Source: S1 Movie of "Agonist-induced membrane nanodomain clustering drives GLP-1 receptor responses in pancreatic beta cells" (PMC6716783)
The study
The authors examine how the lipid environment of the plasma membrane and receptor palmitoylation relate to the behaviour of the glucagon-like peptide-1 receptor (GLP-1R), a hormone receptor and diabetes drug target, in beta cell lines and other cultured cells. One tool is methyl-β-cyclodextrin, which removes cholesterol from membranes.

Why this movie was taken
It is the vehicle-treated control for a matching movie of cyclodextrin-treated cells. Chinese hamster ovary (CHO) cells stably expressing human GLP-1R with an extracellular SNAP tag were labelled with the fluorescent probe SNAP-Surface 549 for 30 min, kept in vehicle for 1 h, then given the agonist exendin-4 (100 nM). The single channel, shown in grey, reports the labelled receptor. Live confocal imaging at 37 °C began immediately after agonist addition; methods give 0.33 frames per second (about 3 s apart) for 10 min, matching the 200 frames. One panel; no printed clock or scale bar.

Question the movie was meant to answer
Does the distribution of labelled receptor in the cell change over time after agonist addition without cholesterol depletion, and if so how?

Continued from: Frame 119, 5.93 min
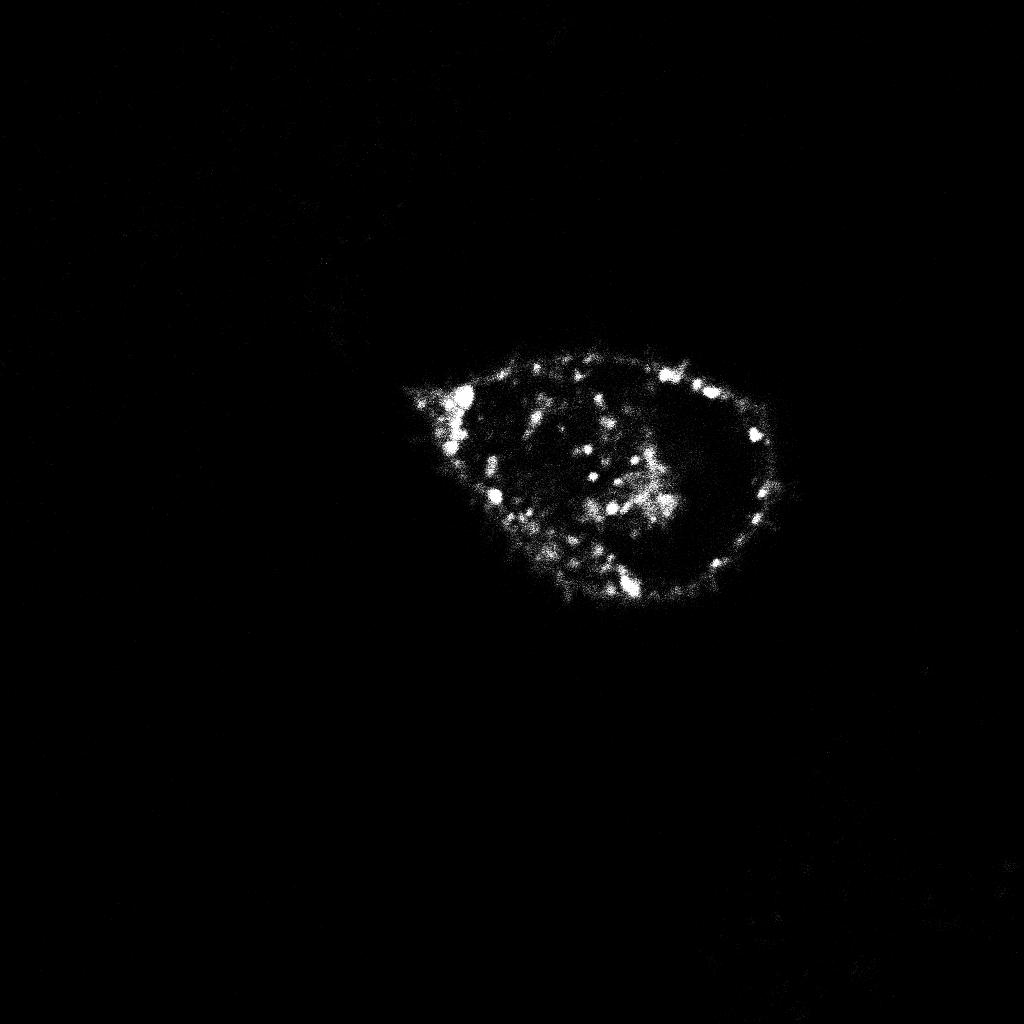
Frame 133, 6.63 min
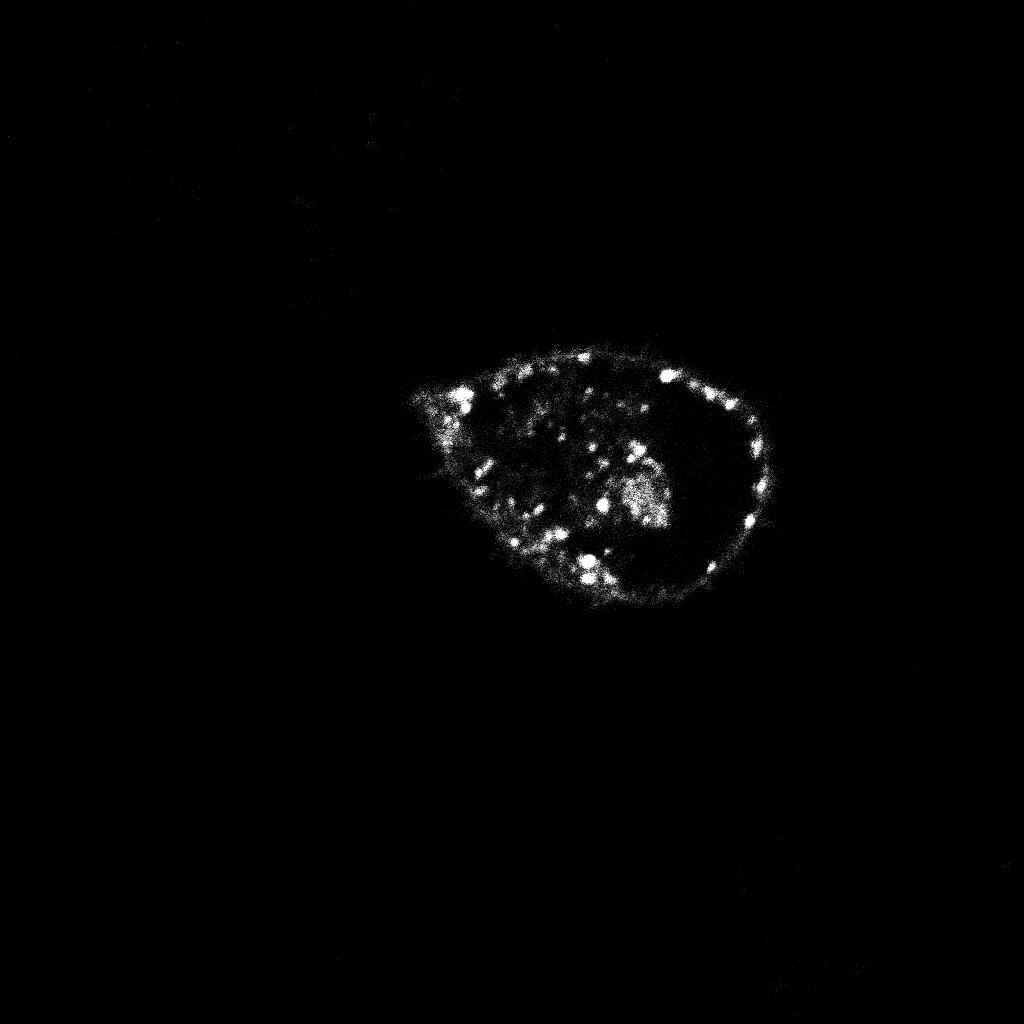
GLP-1R along the nuclear end is now held mostly in stable, separate puncta. The spot at the upper nuclear edge stays in place throughout, and the row beside it becomes a string of well-spaced spots joined by a thin, dim membrane line. Those farther round fade near 6.18 min and are back by 6.38, probably a focal effect. Such lasting spots fit clustered receptor or endosomes held beneath the membrane better than pits that quickly pinch off; none is seen leaving inward.

The compact body at the lower margin elongates, then dwindles to small spots by 6.28 min, so the fusion I revived is not supported as a lasting outcome. Meanwhile a neighbouring endosome just inside brightens from about 6.18 min and persists, ending beside a second spot; receptor transfer between them cannot be shown.

The band at the tip's base breaks into spots and dims. The perinuclear pool becomes a compact, hazy patch edged by vesicles, suggesting small, unresolved endosomes or tubules packed together. Mid-cytoplasmic vesicles look sparser, through gathering or focus.

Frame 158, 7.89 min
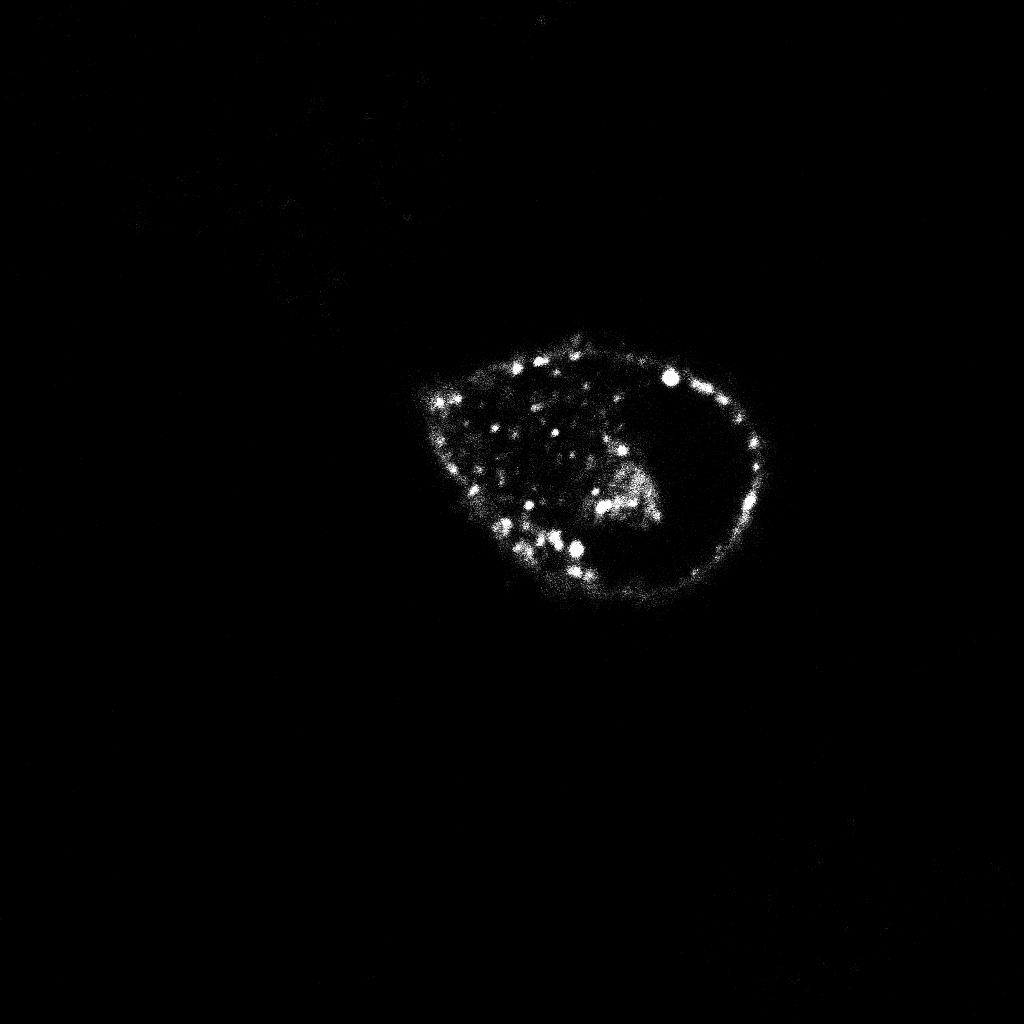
GLP-1R remains largely in puncta, about half of the label lying in or just beneath the cell edge, and the changes over this interval are mostly regrouping of that pool. Along the lower margin, vesicles gather from about 7.04 min into a crowded group just inside the edge that shifts between a chain, a patch and separate bodies but does not disperse, suggesting endosomes that tether and part repeatedly. The bright endosome noted last time stays distinct within it, so its lasting pairing with the second spot has not become fusion.

The spot at the upper nuclear edge looks two-lobed at 7.49 min, then ends as one larger, rounder body. Its neighbours condense into a short, bright segment and spread into a row again. These puncta are therefore less fixed than I described, and may exchange or share receptor beneath the membrane.

Bright vesicles increasingly line the perinuclear patch's cytoplasmic side, perhaps delivering receptor there, though no track inward is resolved. Receptor still traces a thin, patchy surface line, so uptake is incomplete and no further net loss is clear.

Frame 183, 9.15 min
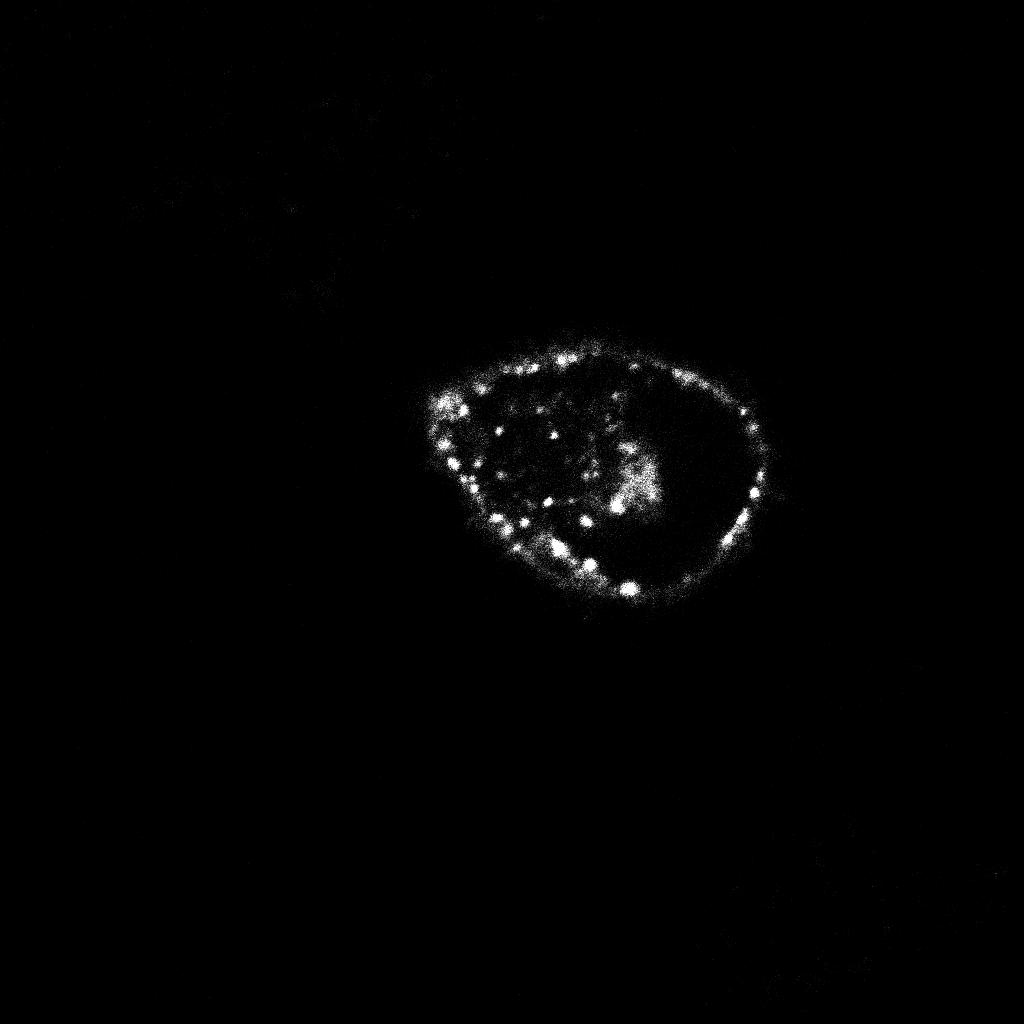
GLP-1R stays in a punctate distribution, split between the cell edge and the interior, and keeps regrouping, with no clear further loss from the thin, beaded surface line. Two small mid-cytoplasmic vesicles barely move throughout, so the section is fairly steady there and those endosomes are probably tethered.

Along the lower margin, the crowded group finally resolves: by 8.94 min several small vesicles give way to fewer, larger bodies, perhaps by docking or fusion. A bright one also appears at the margin beneath the nucleus and persists, but its origin is not resolved.

At the perinuclear patch, two bright vesicles side by side at 8.54 min separate by 8.74 and stay apart, one farther from the patch. Traffic there is therefore not simply inward, which weakens my suggestion of delivery.

The round body at the upper nuclear edge lengthens by 8.09 min and then becomes part of a string of small spots, so its rounding was transient. Puncta become more prominent at the tip and along the adjoining lower edge, through cortical accumulation of receptor or a local focus change.

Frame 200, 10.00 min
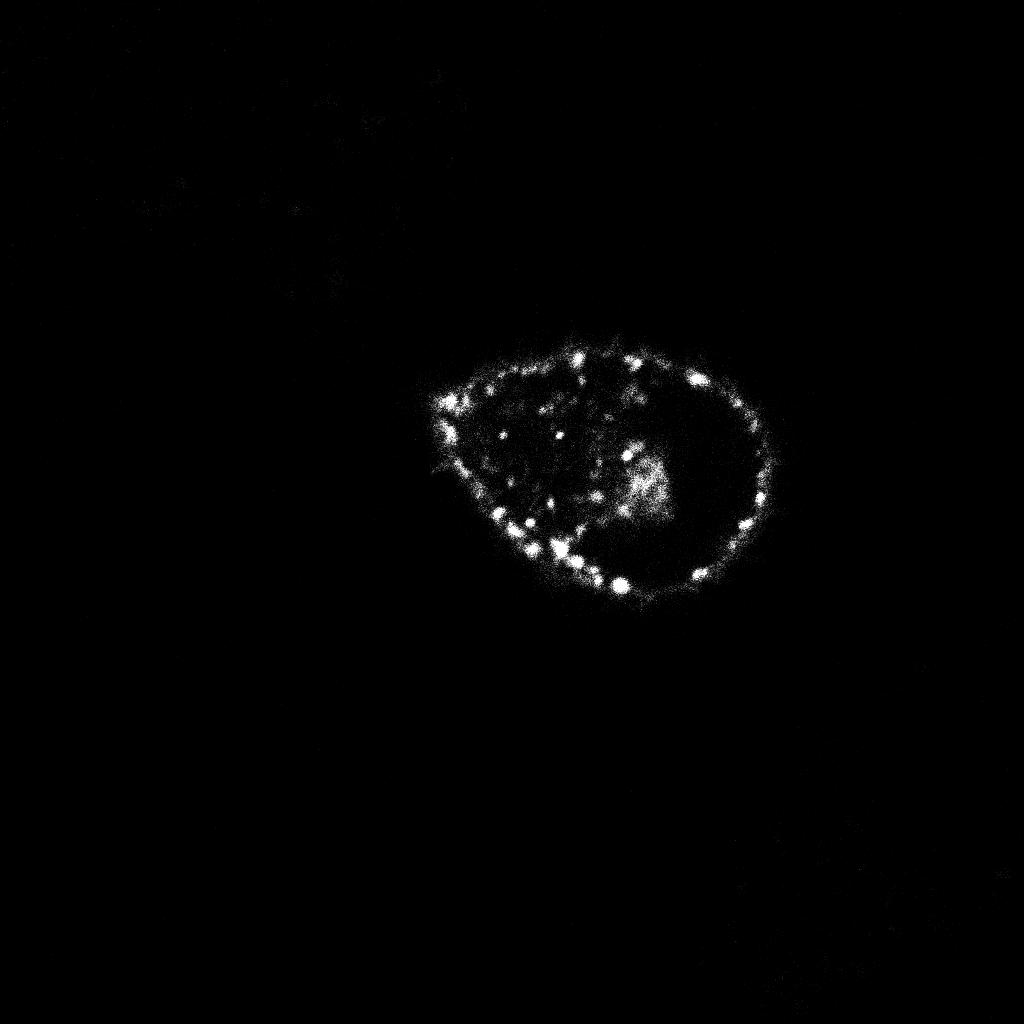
GLP-1R-bearing membrane now moves outward from the perinuclear patch to a bright body at the lower margin, by way of a tubule-like link. The vesicle that had parted from the patch elongates, and at about 9.35 to 9.40 min a thin, receptor-bearing strand joins it to a bright spot on the patch. By 9.45 min the strand has broken into a file of small spots; the leading one advances step by step, reaches the marginal body by 9.50 and merges with it as an arm by 9.55. The body is compact again by 9.85 min. This fits a tubule that extends along a track, perhaps a microtubule, and pinches into carriers that dock with or fuse to a peripheral endosome, although separate vesicles in line would look similar. Next to it, a lobed body becomes a row of small spots by 10.00 min, favouring reversible clustering over fusion.

The two mid-cytoplasmic vesicles remain nearly fixed. Around the nuclear end, a bright segment separates into spots and one brightens at the upper nuclear edge.

Over ten minutes, receptor has shifted toward a punctate distribution. The thin stretches of membrane between spots end at roughly 60% of their starting brightness, and the perinuclear patch holds nearly twice its starting label. Puncta at the edge could still be surface clusters, so net uptake is probable, not proven.

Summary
Exendin-4 activates GLP-1R at the CHO cell surface. In other work on CHO-K1 cells, it causes loss of SNAP-tagged GLP-1R from the surface by endocytosis (PMC5913239). SNAP-Surface 549 follows only receptors that were surface-exposed during labelling. At 0.00 min they form a nearly continuous outline, but vesicles are already present, probably from constitutive uptake. Clustering along the edge is first suspected at about 0.4 min. From about 0.6 to 5 min the section often grazes the sloping membrane, and the vesicle gains at 0.8–2 min are largely optical. When a comparable section returns at 2.36 min, more of the label is inside, the outline is thinner and beaded, and the perinuclear patch holds over twice its starting label. From 5.3 min a large nuclear area is back in view: receptor sits in large puncta at the edge and in a strong perinuclear pool. Until 10.00 min, endosome-like bodies dock, part and regroup, with one probable inward run to the patch (about 5.0–5.2 min) and one outward transfer from it (about 9.35–9.55 min). At the end about half the label lies at or just beneath the edge, and few bright vesicles remain mid-cytoplasm.

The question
Yes, receptor distribution changes. The fairest comparisons pair sections showing a similar extent of nucleus. Between 0.00 and 6.28 min the share of label away from the edge rises from about 44% to 56%, and thin stretches of the outline dim by about 40%. Between 0.6 and 4.4 min the share rises from about 50% to 65%, and the outline dims by about half. The rise holds whichever edge width is used. A fairly smooth outline thus becomes a thin, beaded line while internal label grows, most of it within five minutes. This fits agonist-driven clustering and net endocytosis with cholesterol intact. It stays probable rather than proven: edge puncta may be surface clusters or endosomes, no scission is resolved, and there is one cell, drifting focus and no pre-agonist frame. By 10.00 min the internal share is lower (48%), as the section shifts or some receptor returns outward. In the matching cyclodextrin movie, also one main cell, the outline stays bright and continuous for ten minutes, which suggests that this response depends on cholesterol.

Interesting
1. The perinuclear patch is faint at 0.00 min, more than doubles by 2.4 min, then stays at about twice its starting label without growing further. Receptor may reach a recycling or Golgi-region compartment early, then come to a balance between arrival and departure. Moderate confidence in the gain, low in its identity; volumetric imaging with Rab11, Rab7 and TGN markers, with and without exendin-4, would test it.

2. Large puncta remain at the cell edge from about 6 min on, with none seen leaving inward. They could be surface receptor nanodomains merged by resolution, or endosomes tethered at the cortex. Confident they are at the edge, unsure which. A cell-impermeant cleavable SNAP probe would separate surface from internal receptor; TIRF with clathrin and Rab5 would time any scission.

3. Neighbouring bodies repeatedly join and part (about 2.6–2.8, 4.2–4.8 and 5.0–5.3 min), and at about 9.35–9.55 min a strand from the patch breaks into spots that join a marginal body. This suggests reversible docking, and tubular carriers running outward, which could return receptor toward the surface. Moderate confidence, since overlap in depth could mimic it; fast volumetric imaging with two-colour content mixing, and microtubule depolymerisation, would test it.

